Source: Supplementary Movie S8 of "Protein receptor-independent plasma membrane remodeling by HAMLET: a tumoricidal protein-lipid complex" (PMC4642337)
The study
HAMLET is a complex of partially unfolded human alpha-lactalbumin and oleic acid that kills tumour cells. The authors add it to giant unilamellar vesicles (GUVs, cell-free lipid bilayer spheres) and to cultured cells, and test how it affects membranes.

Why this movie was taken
Other GUVs in the study are made of one purified phospholipid (POPC). Here they are made from lipids extracted from A549 human lung carcinoma cells, a more complex mixture. No living cells are filmed. The methods give 2% by mass rhodamine-B DOPE as the lipid label, so the green is most likely a display colour marking lipid; HAMLET itself is apparently not shown. The vesicles, filled with sucrose solution, were given 30 µM HAMLET from outside. Single field, spinning disk confocal. The printed clock runs from 00:16:46 to 00:17:12 (apparently h:min:s after HAMLET addition), 53 frames, about 0.5 s apart. The length of the white scale bar is not stated for the movie.

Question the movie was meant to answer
Do vesicles made of tumour-cell lipids change after HAMLET is added, and if so how, where and how fast?

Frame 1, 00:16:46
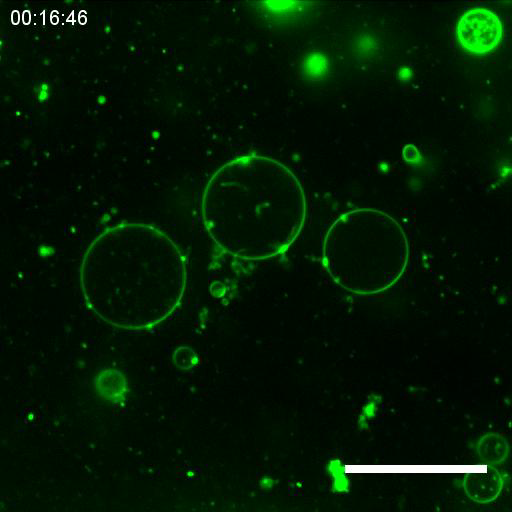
Each large vesicle is a closed lipid bilayer around sucrose solution, built from A549 lipids, with no cytoskeleton, no metabolism and probably little of the cell's membrane protein. Its shape therefore depends on bilayer mechanics: lipids flow sideways within the sheet, the sheet bends readily but tears after only a few percent of stretch, and water crosses far faster than sucrose, so enclosed volume is nearly fixed by osmosis. HAMLET arrives from outside, and its oleic acid and partly unfolded protein could insert into the outer leaflet, adding area or curvature on one side, or loosening the packing. The experiment asks whether this mixed tumour lipid bilayer then deforms, leaks or breaks.

Nearly 17 minutes after HAMLET, the three largest vesicles are still closed, and their smooth, circular outlines suggest membranes taut enough to hide any spare area. Lipid is not evenly spread, however: bright rhodamine-DOPE foci sit on all three rims, small vesicles and aggregates cluster beside the central one, and short curved strands, probably tubules or folded membrane, lie within its outline. HAMLET may have produced these, but extracted lipids often swell into imperfect, multilayered vesicles, and without an earlier frame I cannot separate the two. Intact outlines also do not exclude leakage, since no dye reports the lumen.

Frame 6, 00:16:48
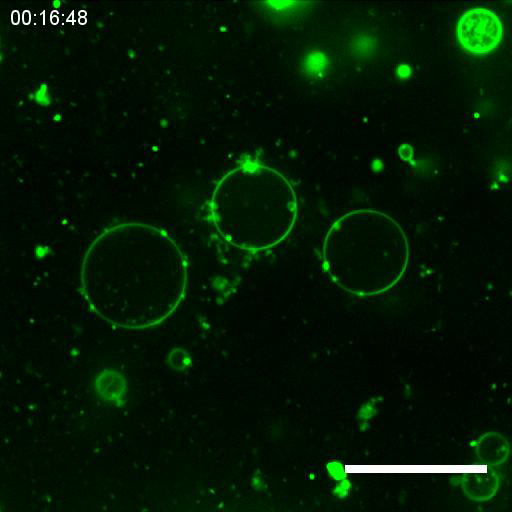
The central vesicle is rapidly losing both contents and membrane area. It keeps its size for the first half second, then its diameter falls by nearly a fifth in about two seconds, which for a sphere means about a third of its surface and nearly half its volume, and the shrinkage speeds up. Osmotic water loss alone would be too slow and would leave a slack membrane. This one stays round, so sucrose solution is probably escaping through a pore while surface lipid is removed in step. No gap shows in this optical section. The assumption of nearly fixed volume therefore fails for this vesicle.

Some of the removed bilayer probably collects outside: the lipid focus at its upper rim grows into a bright, ragged cluster, and tufts appear along its left side. Some also goes inward, because a small ring-shaped bud appears just inside the right rim as the older internal strands shorten and disappear from view. HAMLET may draw lipid into these folds, raising tension that holds a pore open and squeezes fluid out. The two large neighbours keep their size, arguing against a focus shift or general osmotic shock.

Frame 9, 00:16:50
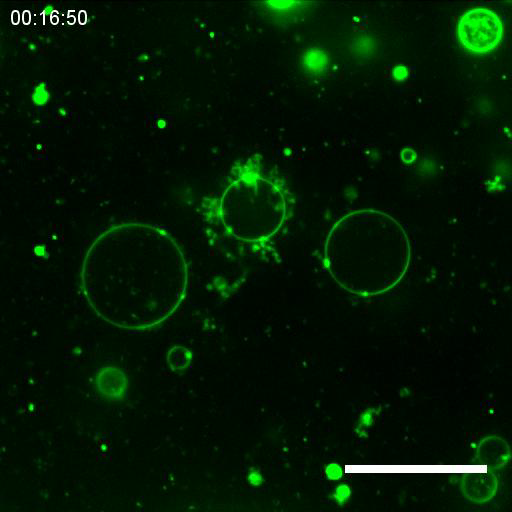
The central vesicle keeps emptying while bilayer passes from its smooth surface into folds, mostly outside it. In about 1.5 seconds its diameter falls by almost another quarter, which for a sphere means about 40% of its remaining surface and just over half its remaining volume. The radius shrinks at a fairly steady pace, and the rim stays round, so area removal and fluid escape still appear coupled through probable, unseen pores.

The lipid sink is no longer mainly the upper cluster: branched tufts now project from nearly every side. Many touch the retreating rim, while others, below and to the left, are left behind with a gap in this section. Because most of the shed membrane bulges outward, HAMLET's oleic acid or protein may expand the outer leaflet, favouring tubules or small buds. That cannot be the whole story, because the ring-shaped bud persists inside the right rim and a short strand grows inward beneath the upper cluster. Debris gathered by the contracting rim could add to the fringe.

Both large neighbours hold their size, so this collapse depends on the individual vesicle's state, perhaps a chance pore or its folded membrane.

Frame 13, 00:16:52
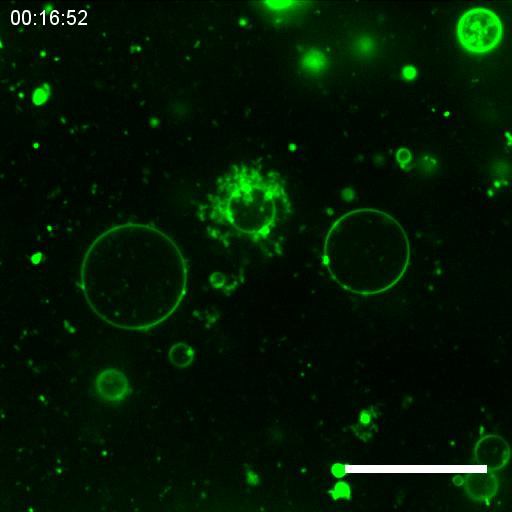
The central vesicle is still turning its smooth bilayer into folded membrane, with folds both outside and inside the rim. In two seconds its diameter falls by nearly a third, meaning over half its remaining surface and nearly 70% of its remaining volume. Each half second removes about a tenth of the radius that is left, so the absolute pace slows as the vesicle gets smaller, as expected if conversion acts across the surface, though a few frames cannot prove it.

The fringe's outer edge moves in only slightly while the rim retreats, so new folds fill the space between them and merge into a dense mantle, thickest above. Much of the fringe is therefore probably membrane left by the vesicle itself, rather than swept-up debris. Several short strands now enter the lumen from the upper foci, and a curved one hangs near where the earlier ring-shaped bud sat. Outer-leaflet expansion alone looks insufficient; lateral compression or collapse around sticky foci could buckle lipid both ways. The two large neighbours remain unchanged in size.

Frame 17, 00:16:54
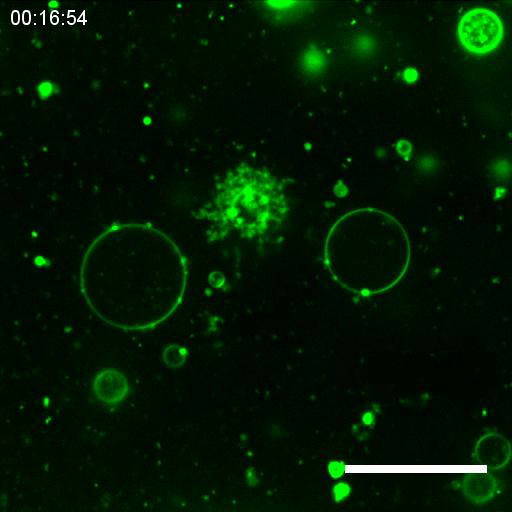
The central vesicle loses the last of its smooth bilayer but has not yet closed up. The contraction slows: over about 1.5 seconds the lower arc stays smooth longest, then by the end it too is replaced by lipid foci. The foci form a ring still more than a third as wide as the original vesicle, around one larger dark space and some smaller ones. Part of the lumen may therefore persist behind a folded wall, and a closed remnant above or below this section is also possible. Conversion of the smooth surface took about seven and a half seconds from the first shrinkage.

The mantle's upper outer edge barely moves while the ring of foci thickens, supporting the idea that retreating bilayer leaves its folds behind. The lipid stays together as a compact, tangled cluster. Wholesale detergent-like dissolution into micelles is therefore unlikely, and so is a single sudden burst. HAMLET may help the folds adhere, though I cannot see it here.

Both large neighbours keep their diameters, but lipid foci now stand out along the left one's upper rim and at the right one's base. These could be early folding sites, or existing foci drifting through the section.

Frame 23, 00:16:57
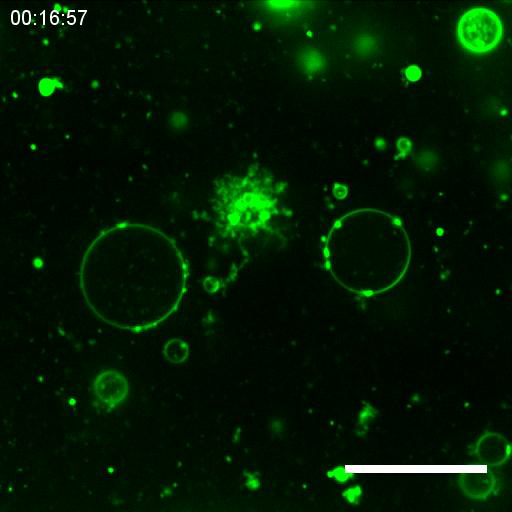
The collapsed vesicle has passed from rapid shrinkage to slow consolidation. Its mantle keeps about the same reach, while the ring of foci fuses into a brighter, denser core, probably as the last bilayer folds and the folds adhere. Small dark pockets remain within the core, so some lumen may still be trapped. The beaded strand that runs from below the cluster toward a small vesicle, visible in pieces since about 00:16:51, now shows as a longer, more continuous line. It is probably a membrane tubule, though a connection is not certain. The lipid neither disperses nor re-forms a sphere, which again argues against wholesale micellisation.

The right neighbour's faint upper-left focus brightens, a new one appears at its upper right about a second later, and both persist while more crowd its left rim. They could be local folds or buds like those seen during the first collapse, or existing foci diffusing into the section. Its diameter does not measurably change, so any bilayer drawn into them is still a small share. The left neighbour also holds its size.

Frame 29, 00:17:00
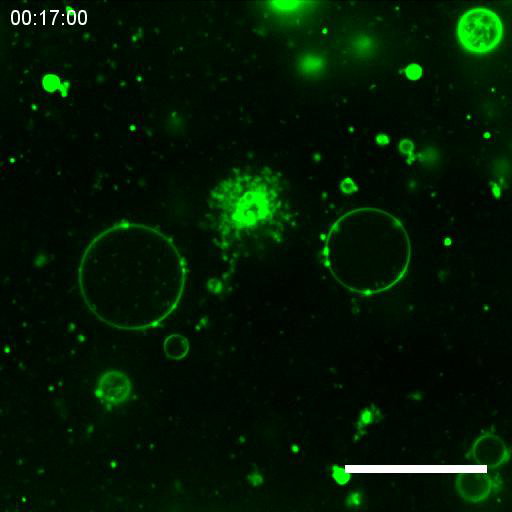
The collapsed vesicle keeps consolidating slowly. Its lipid core draws into a slightly tighter knot around one or two small dark pockets, perhaps trapped lumen, while the mantle keeps roughly the same reach. The mantle's branched strands give way to finer, more separate puncta, and the strand hanging below becomes fainter and more broken. The tubules may be pearling or fragmenting into small vesicles, as thin bilayer tubes can when tension or leaflet area changes, but strands tilting out of the section would look similar. Most of the lipid still stays together, so the folds probably adhere or remain connected.

The right neighbour's upper foci fade within about two seconds, while those on its left rim remain. This weakens my suggestion that the upper foci were growing folds; they more likely drifted through the section. A focus at the left neighbour's base likewise appears to slide along the rim, as expected for material carried on a fluid bilayer. Both vesicles keep their diameters, so neither has started to collapse.

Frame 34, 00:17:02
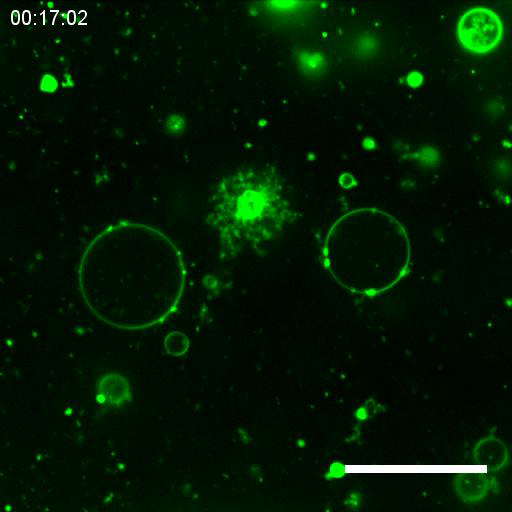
The collapsed vesicle's lipid core closes up further. The dark pockets in the core shrink within about a second and are now barely visible, so any trapped lumen has probably drained or been squeezed out as the folds pack together, though it may have moved out of this section. The mantle keeps its reach and granular texture, which suggests adhesion draws in the core while the outer tubules and puncta stay put.

The strand hanging below becomes more continuous around 00:17:01, then shows a gap above the small vesicle. Its earlier fading therefore looks more like strands moving through the section than lasting fragmentation, and the present gap may be no different.

On the right neighbour, foci at the base and lower right grow brighter while one at the upper right comes and goes. The left neighbour's lower focus keeps sliding along its rim. Both bilayers stay round and unchanged in diameter, so lipid foci alone do not trigger collapse within seconds.

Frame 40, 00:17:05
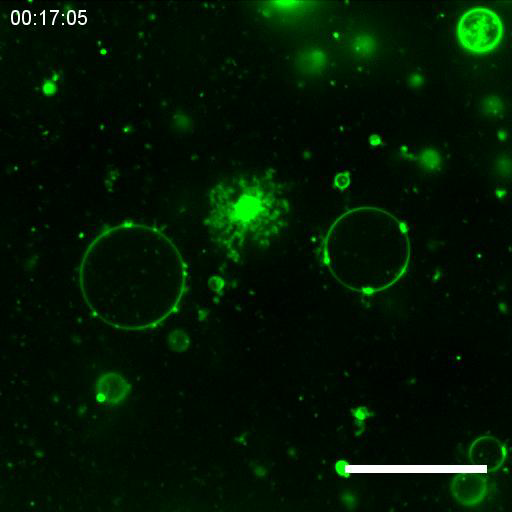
The collapsed vesicle completes the packing of its core: a small pocket stays visible for about another second, then closes by roughly 00:17:04 as the surrounding lipid becomes one compact knot. The last trapped lumen has probably been squeezed out or hidden as the folds adhere, though the core is bright enough to mask a tiny one. The mantle keeps nearly its full reach and its granular, looped texture, so the outer membrane still does not follow the core inward and is not visibly dissolving.

On the right neighbour, the upper-right focus brightens from about 00:17:03 and stays, and the lower-right one dims for a second or so before recovering. Of the pair on the left rim, the upper member fades for about 1.5 seconds and is returning by the end. Such brief losses fit lipid deposits or folds sliding along the fluid bilayer or tilting out of the section better than lasting growth or merging. The left neighbour carries more small foci around its rim. Both vesicles keep round outlines and steady diameters, so neither has lost measurable area or volume.

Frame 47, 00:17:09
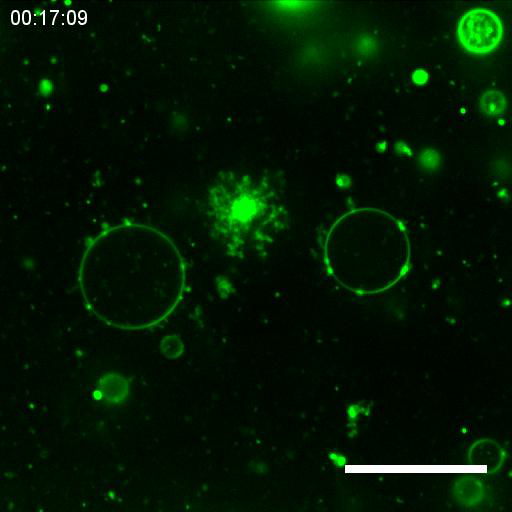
The collapsed vesicle settles into a nearly stable end state, a compact lipid core held inside an open mantle. The brightest part of the core contracts a little further, by about a tenth in radius until roughly 00:17:08, although slight dimming could add to that. The mantle keeps its reach but shows clearer branches and dark gaps between them. Its outer tubules and buds may be separating or still drawing lipid toward the core, though strands swaying through the section could look the same. With little or no lumen left to expel and the folds probably adhering, little seems to drive further shrinkage, and the lipid still does not disperse.

On the right neighbour, the left focus slides down the rim while the basal one moves toward it. These opposite movements rule out simple rotation of the vesicle in the imaging plane and fit deposits carried independently on a fluid bilayer. The lower-right focus brightens from about 00:17:07, while the upper-right one stays bright apart from a momentary dip. A short strand stands on its top, seen on and off since about 00:17:02 and perhaps a tubule, and the left neighbour shows small external foci at its upper left. Both keep their diameters, so any outward folding has cost little area.

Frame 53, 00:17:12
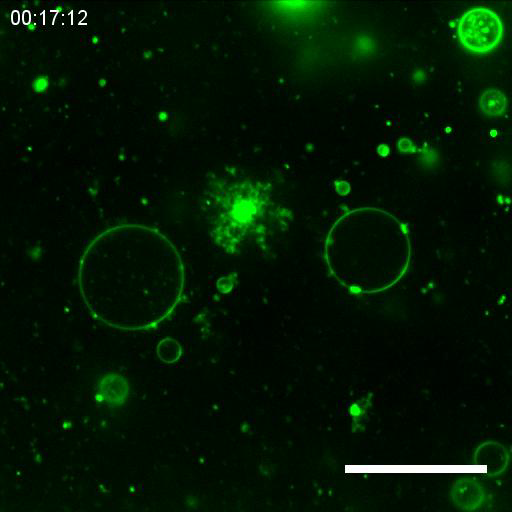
The collapsed vesicle stays in its end state: the core neither tightens nor loosens, and the mantle only rearranges its puncta and branches. About 18 seconds after the collapse, its lipid still neither disperses nor reseals into a large sphere, so adhesion among the folds probably holds it.

The neighbours' bilayers remain round and unchanged in diameter while their lipid deposits keep turning over. On the right one, the lower-right focus fades by about 00:17:11 and the left focus just after, while the basal one becomes larger and brighter. They never visibly meet, so growth by merging is unproven. Its top strand persists as a shorter tuft, but the left neighbour's upper-left external foci are gone, so those were probably not lasting folds. Several small vesicles now show clear lumens, probably as they move in focus.

Overall, one tumour-lipid vesicle folded up within about eight seconds while two stayed closed. HAMLET's role is plausible, but this movie has no untreated comparison.

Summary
Each vesicle is a closed bilayer of A549 lipids around sucrose solution, so its shape depends on membrane area, enclosed volume and tension. At 00:16:46, nearly 17 minutes after HAMLET, the three largest vesicles are round and closed but already carry lipid foci. About half a second later the central vesicle starts to shrink without losing its roundness. By 00:16:52 its diameter is under half the original, which for a sphere means about 80% of its smooth surface and 90% of its volume have gone. Its bilayer passes into tubules, buds or folds, mostly outside the rim and some inside, while its contents probably escape through unseen pores.

The smooth rim is gone by about 00:16:54, leaving a ring of lipid foci around dark space, still over a third of the original width. The last visible pockets close by about 00:17:04 as lipid packs into a dense core. The surrounding mantle then hardly contracts, and core and mantle persist to 00:17:12 without dispersing or resealing. Both large neighbours keep their diameters to within about 1% throughout, although lipid foci move and change on their rims.

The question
The movie answers this partly. A tumour-lipid vesicle does change in the presence of HAMLET: its smooth bilayer becomes folded lipid within about eight seconds (00:16:46 to 00:16:54, clearest at 00:16:52), and the core packs until about 00:17:04. The change is first obvious at an existing focus, spreads around the rim and leaves lipid mainly outside it. The two large neighbours show no measurable shrinkage (compare 00:16:46 with 00:17:12), so collapse is not simultaneous.

Two companion movies, S1A and S1C, with clocks near one minute, also show vesicles shrinking and leaving lipid fringes while others stay closed. In S1A one vesicle halves its diameter in about a second, then shrinks slowly for some 20 seconds. Their lipid is not stated in the files, so I cannot call them the POPC comparison.

Cause and delay remain open. This movie has no untreated vesicles, no frames from its first 16 minutes, no HAMLET signal and no lumen dye. Other work makes HAMLET's role plausible: egg-lecithin vesicles kept their shape for an hour untreated, whereas HAMLET deformed vesicles and caused dye leakage; oleic acid alone caused neither [PMC2826418].

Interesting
1. The mantle stays open instead of following the core inward, spanning about four-fifths of the original diameter at 00:16:52 and about three-quarters at 00:17:12. Retreating bilayer may leave folds in place, perhaps held by adhesion or drag. I am fairly confident of the pattern but not of the mechanism. Fast three-dimensional imaging could follow the folds, and photobleaching could test whether mantle and core remain continuous.

2. The central vesicle stays round while losing area and volume together. Between about 00:16:48 and 00:16:52 each half second removes close to a tenth of the remaining radius. Lipid uptake into folds may keep tension high and hold pores open. The coupling is well supported, the pores are inferred. Melittin causes a similar "phased shrinkage", with bright particles on the surface and a rapid fall in size [PMC3705284], so the response may not be special to HAMLET. Lumen dyes of different sizes could time leakage and size the pores, and micropipette aspiration could set the tension.

3. Vesicles in the same bath respond differently. The central one began with internal strands and adjoining aggregates, which might predispose it, or collapse might be a chance event. Foci alone are not enough: both neighbours carry them, and in companion movie S7 a vesicle with many foci keeps labelled HAMLET out of its lumen for 48 seconds. With one collapse here, confidence is low. Many vesicles could be scored for starting structure and collapse time, with labelled HAMLET to compare binding and untreated vesicles as controls.

